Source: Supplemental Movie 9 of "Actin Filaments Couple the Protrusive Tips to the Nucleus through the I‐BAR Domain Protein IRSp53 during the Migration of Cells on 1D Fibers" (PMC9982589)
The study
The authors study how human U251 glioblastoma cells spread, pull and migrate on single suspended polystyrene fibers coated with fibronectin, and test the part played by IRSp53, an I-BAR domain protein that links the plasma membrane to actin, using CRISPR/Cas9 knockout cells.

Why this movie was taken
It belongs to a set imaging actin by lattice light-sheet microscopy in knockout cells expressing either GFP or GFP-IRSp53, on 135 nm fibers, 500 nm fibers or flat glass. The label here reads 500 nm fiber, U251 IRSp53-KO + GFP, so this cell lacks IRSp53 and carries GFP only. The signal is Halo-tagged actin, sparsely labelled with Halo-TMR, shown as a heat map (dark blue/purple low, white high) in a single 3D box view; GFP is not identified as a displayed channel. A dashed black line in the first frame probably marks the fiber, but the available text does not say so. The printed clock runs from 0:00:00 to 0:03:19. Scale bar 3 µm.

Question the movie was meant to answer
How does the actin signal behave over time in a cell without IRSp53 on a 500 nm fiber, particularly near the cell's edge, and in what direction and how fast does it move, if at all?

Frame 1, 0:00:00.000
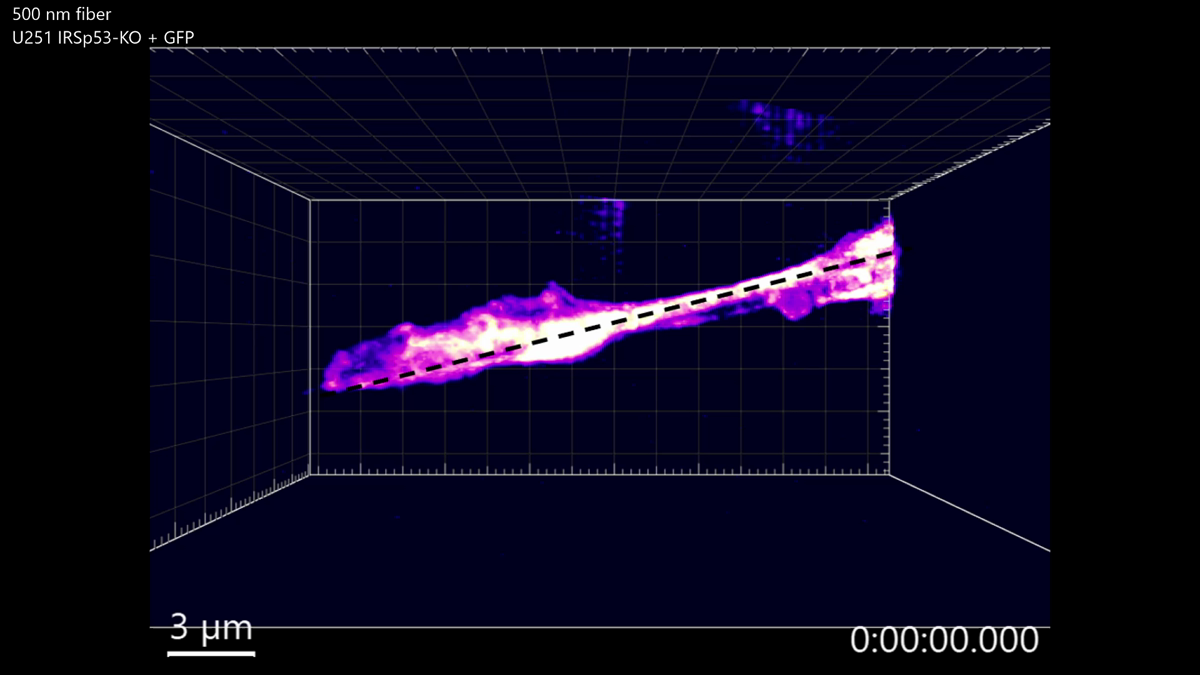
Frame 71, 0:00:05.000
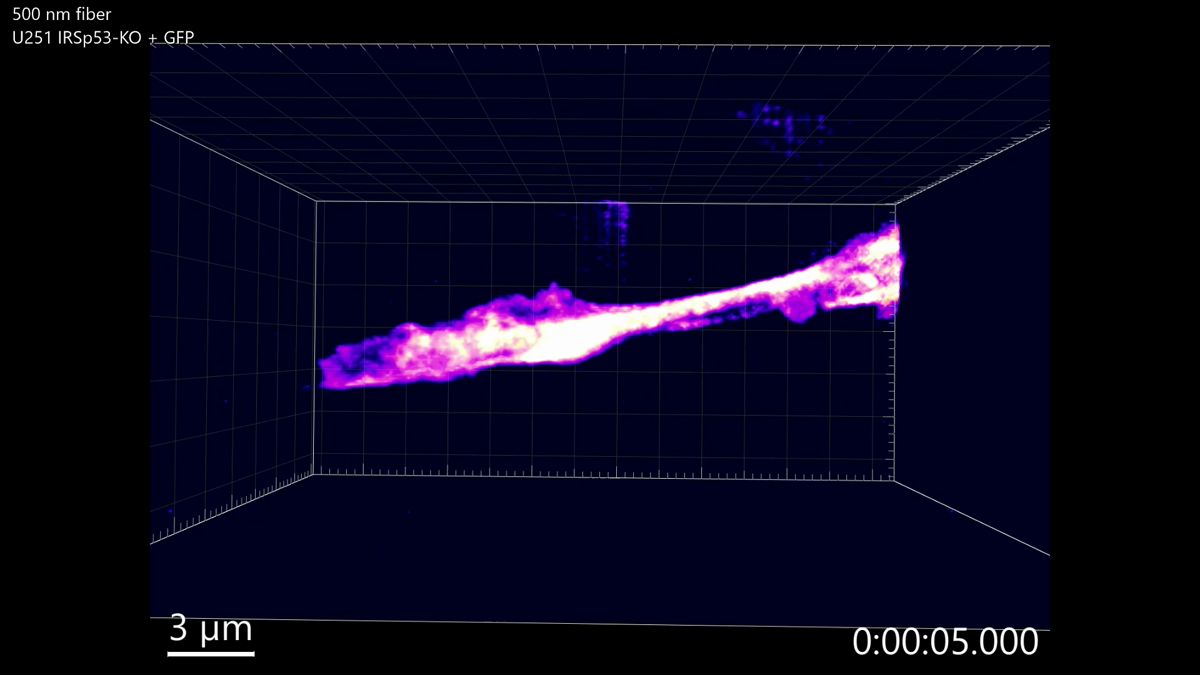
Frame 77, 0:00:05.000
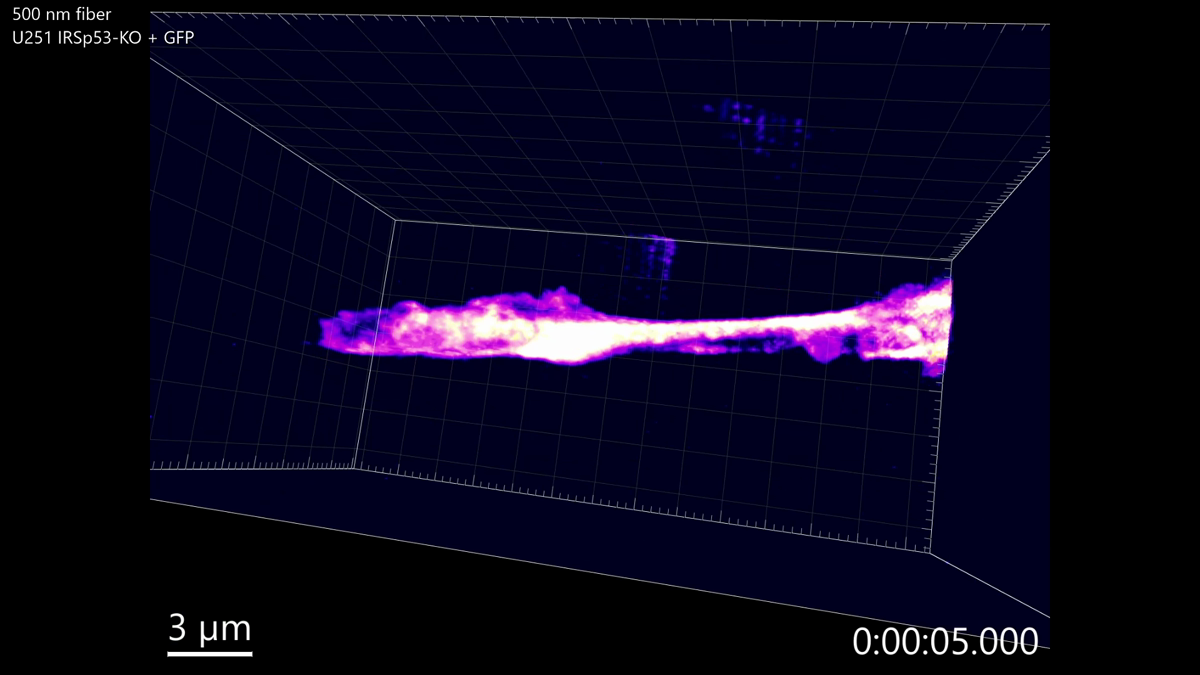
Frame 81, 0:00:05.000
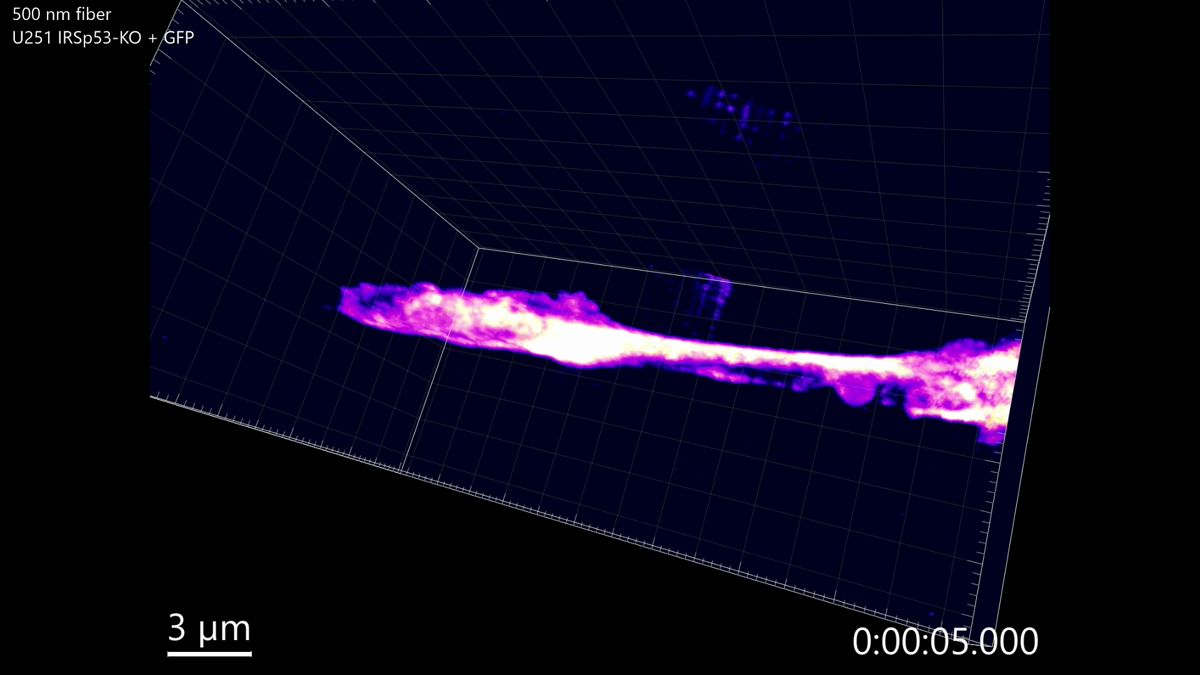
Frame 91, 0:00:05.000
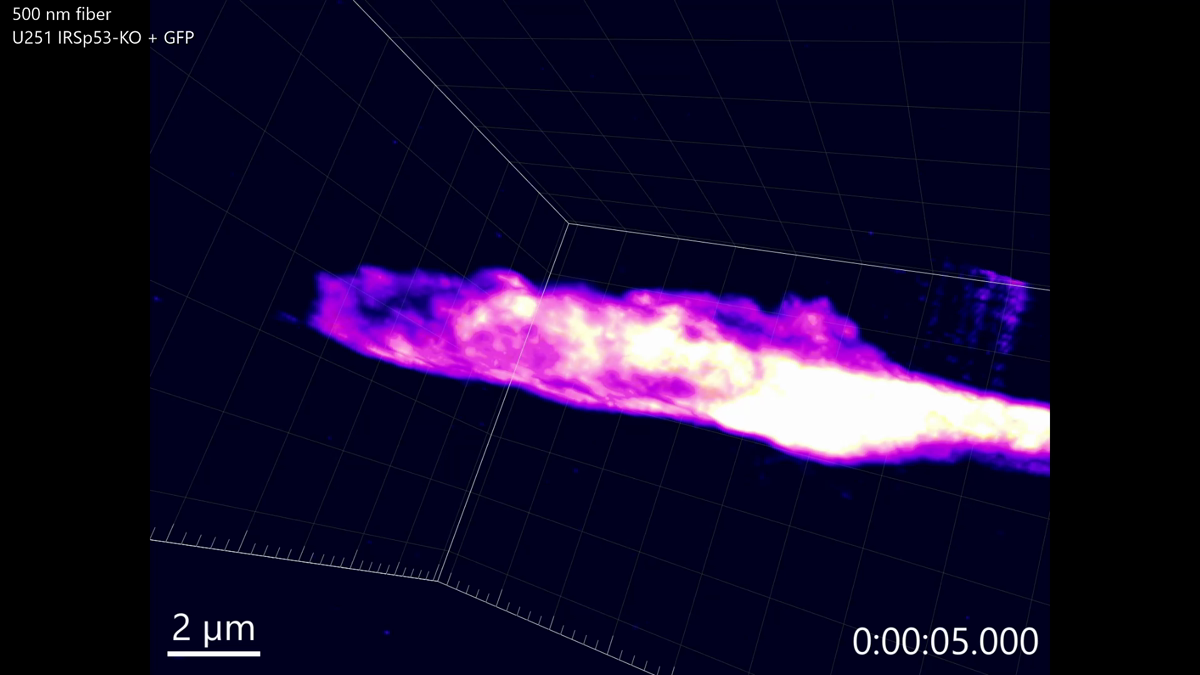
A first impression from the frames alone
Front actin may have changed sides of the fiber: one margin thins while a dome appears on the other, as coiling or rolling would do. Seen: frames 1 and 557 share one view and box position. At the start the flank that later carries the dome is smooth, and the opposite flank is a fairly filled, ruffled margin. At the end the dome stands on the formerly smooth flank, while the opposite margin toward the tip is split and lacy. The notes report the dome and the thinning separately and do not consider that they may be one event. Established: protrusions on suspended fibers can coil around them. Inference: a broad front rolling around the fiber, or contents passing from one side to the other, would produce both changes together without axial flow. An azimuthal movement would be missed by a search for rearward streams. Alternatives are independent ruffling on one side and disassembly on the other.

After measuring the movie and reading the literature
Dome and thinning margin; rolling not shown
In the one cell of this kind that was filmed, an actin dome appears near the front while another margin thins, but once the movie's turning camera is taken into account they sit roughly a quarter-turn apart rather than on opposite sides of the fiber, and rolling of the front around the fiber is not shown, although a slow turn in one direction cannot be ruled out.

The first reader suggested that a dome and a thinning margin at the front of this IRSp53-lacking cell were one event: the front rolling around its fiber. This is one dome in one cell, without replicate. The decisive test needs the original volumes and could not be run; my substitute does not settle slow or forward rotation.

The two changes are real. Frames 64 and 557 share a view, with the neck shifted about one pixel. The lower bulge grows from 0.81 to 1.20 µm, and the upper tip margin loses about 40-50% of its projected area. The lower side as a whole gains nothing, however, and front signal falls 22%, so the pictures do not show a transfer from side to side.

The still frames mislead because the camera makes a full turn. I recovered its pose at 18 times from the drawn box, to 2 px or better. The dome is in profile at the top around 80-96 s and at the bottom around 136-172 s, about half a camera turn later, as a fixed dome would be. In the opening and closing views it mostly faces the viewer, roughly a quarter-turn from the thinning margin. The tip sheet is edge-on in both phases, so it has not obviously turned.

A joint fit to hand-read heights gives a drift of 0.14 degrees per second (95% -0.08 to 0.34), stable when any point is dropped. Other versions disagree. Automated heights prefer +0.55 to +0.60, and one degenerate fit +1.04; allowing an offset between phases gives about zero for hand-read heights and for automated heights without frame 256, but separates zero from +1 only weakly. Automated readings used a projected line visibly off the bright ridge, so I favour the hand readings, which were not blinded. Backward drift fits worse in every version. Published coiling in myoblasts takes about 350 s a turn, 1 degree per second, in either direction.

Timing leans against a single event: the tip is patchy at 0-5 s, before the dome shows at about 19-37 s. The likeliest account, about 70%, is a bulge growing in place beside an independently ruffling and thinning sheet. Whether it is a bleb or a ruffle is untested without a membrane marker. Rolling keeps about 12%, early transfer about 10%.

The paper uses this imaging only for flow kymographs; Figure 8B appears to show the dome without comment, and Figure 3 reports coil width, not angle. None of four other light-sheet movies, viewed by eye, shows a comparable lasting dome. As evidence for rolling, this scores low.

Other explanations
1. Front rolls or coils around the fiber in one direction (about 12%). For: automated-height fits prefer +0.55 to +1.04 degrees/s; coiling on fibers is established. Against: profile views half a camera turn apart, the frozen 96.3 s views and the edge-on tip sheet; hand-read fits near zero.
2. Material passes from the thinning margin into the dome in 0-60 s, then stays (about 10%). For: same cell; onset lies outside the fit. Against: the tip is patchy before the dome appears; the lower side has no net area gain in the matched view. Projected area is not mass, so it is not excluded.
3. A smaller dome was already facing the viewer at t=0 and was partly revealed by the turn (about 10%). For: the joint fit predicts 0.99 µm at the lower edge for an unchanging dome, midway between the observed 0.81 and 1.20. Against: the matched view changes visibly.
4. Bleaching or display scaling contributes to the lacy margin (about 10%). For: front signal falls 22%. Against: the margin outline itself changes and the neck and rear stay saturated.
Rivals 3 and 4 can coexist with the best reading.

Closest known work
PMC10497540 (opened at passages), the nearest: dual-view light-sheet with circumferential kymographs shows actin ruffles rotating around suspended fibers in C2C12 cells, a nearly complete turn in about 350 s and in both directions. Same: actin angle on a suspended fiber. Differs: measured rotation, other cells. Nothing is left as new here unless rolling were demonstrated.
PMC9982589 (source, opened): knockout cells coil with smaller width; compatible with little coiling here but a different measurement.
PMC9337749 (opened at passages): blebs swell in tens of seconds as spherical bulges and the cortex re-forms late; similar shape and timescale, no fiber, and identity is untested here.
PMC8960877 and PMC8042924 (search abstracts only): filopodial twisting, and ruffles by lattice light-sheet; related, not on suspended fibers.

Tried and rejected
Single-phase fits with free radius were degenerate. One depth refit (frame 245) hit its bound and gave no height, so frames 195-266 were re-read by hand against the bright ridge. The first version of this report treated the joint fit as rejecting published-pace coiling; the re-test with automated heights and a phase offset showed that is true for backward drift only, so the claim was narrowed. Scale-bar labels appear rounded (71 px labelled 1 µm, 98 px labelled 2 µm) and were not relied on for single-corner depths. A looping clock, as in Movies 7, 8 and 10, was rejected for Movie 9: sampled clock readings only rise from 0 to 199 s, with held time points during some camera moves.

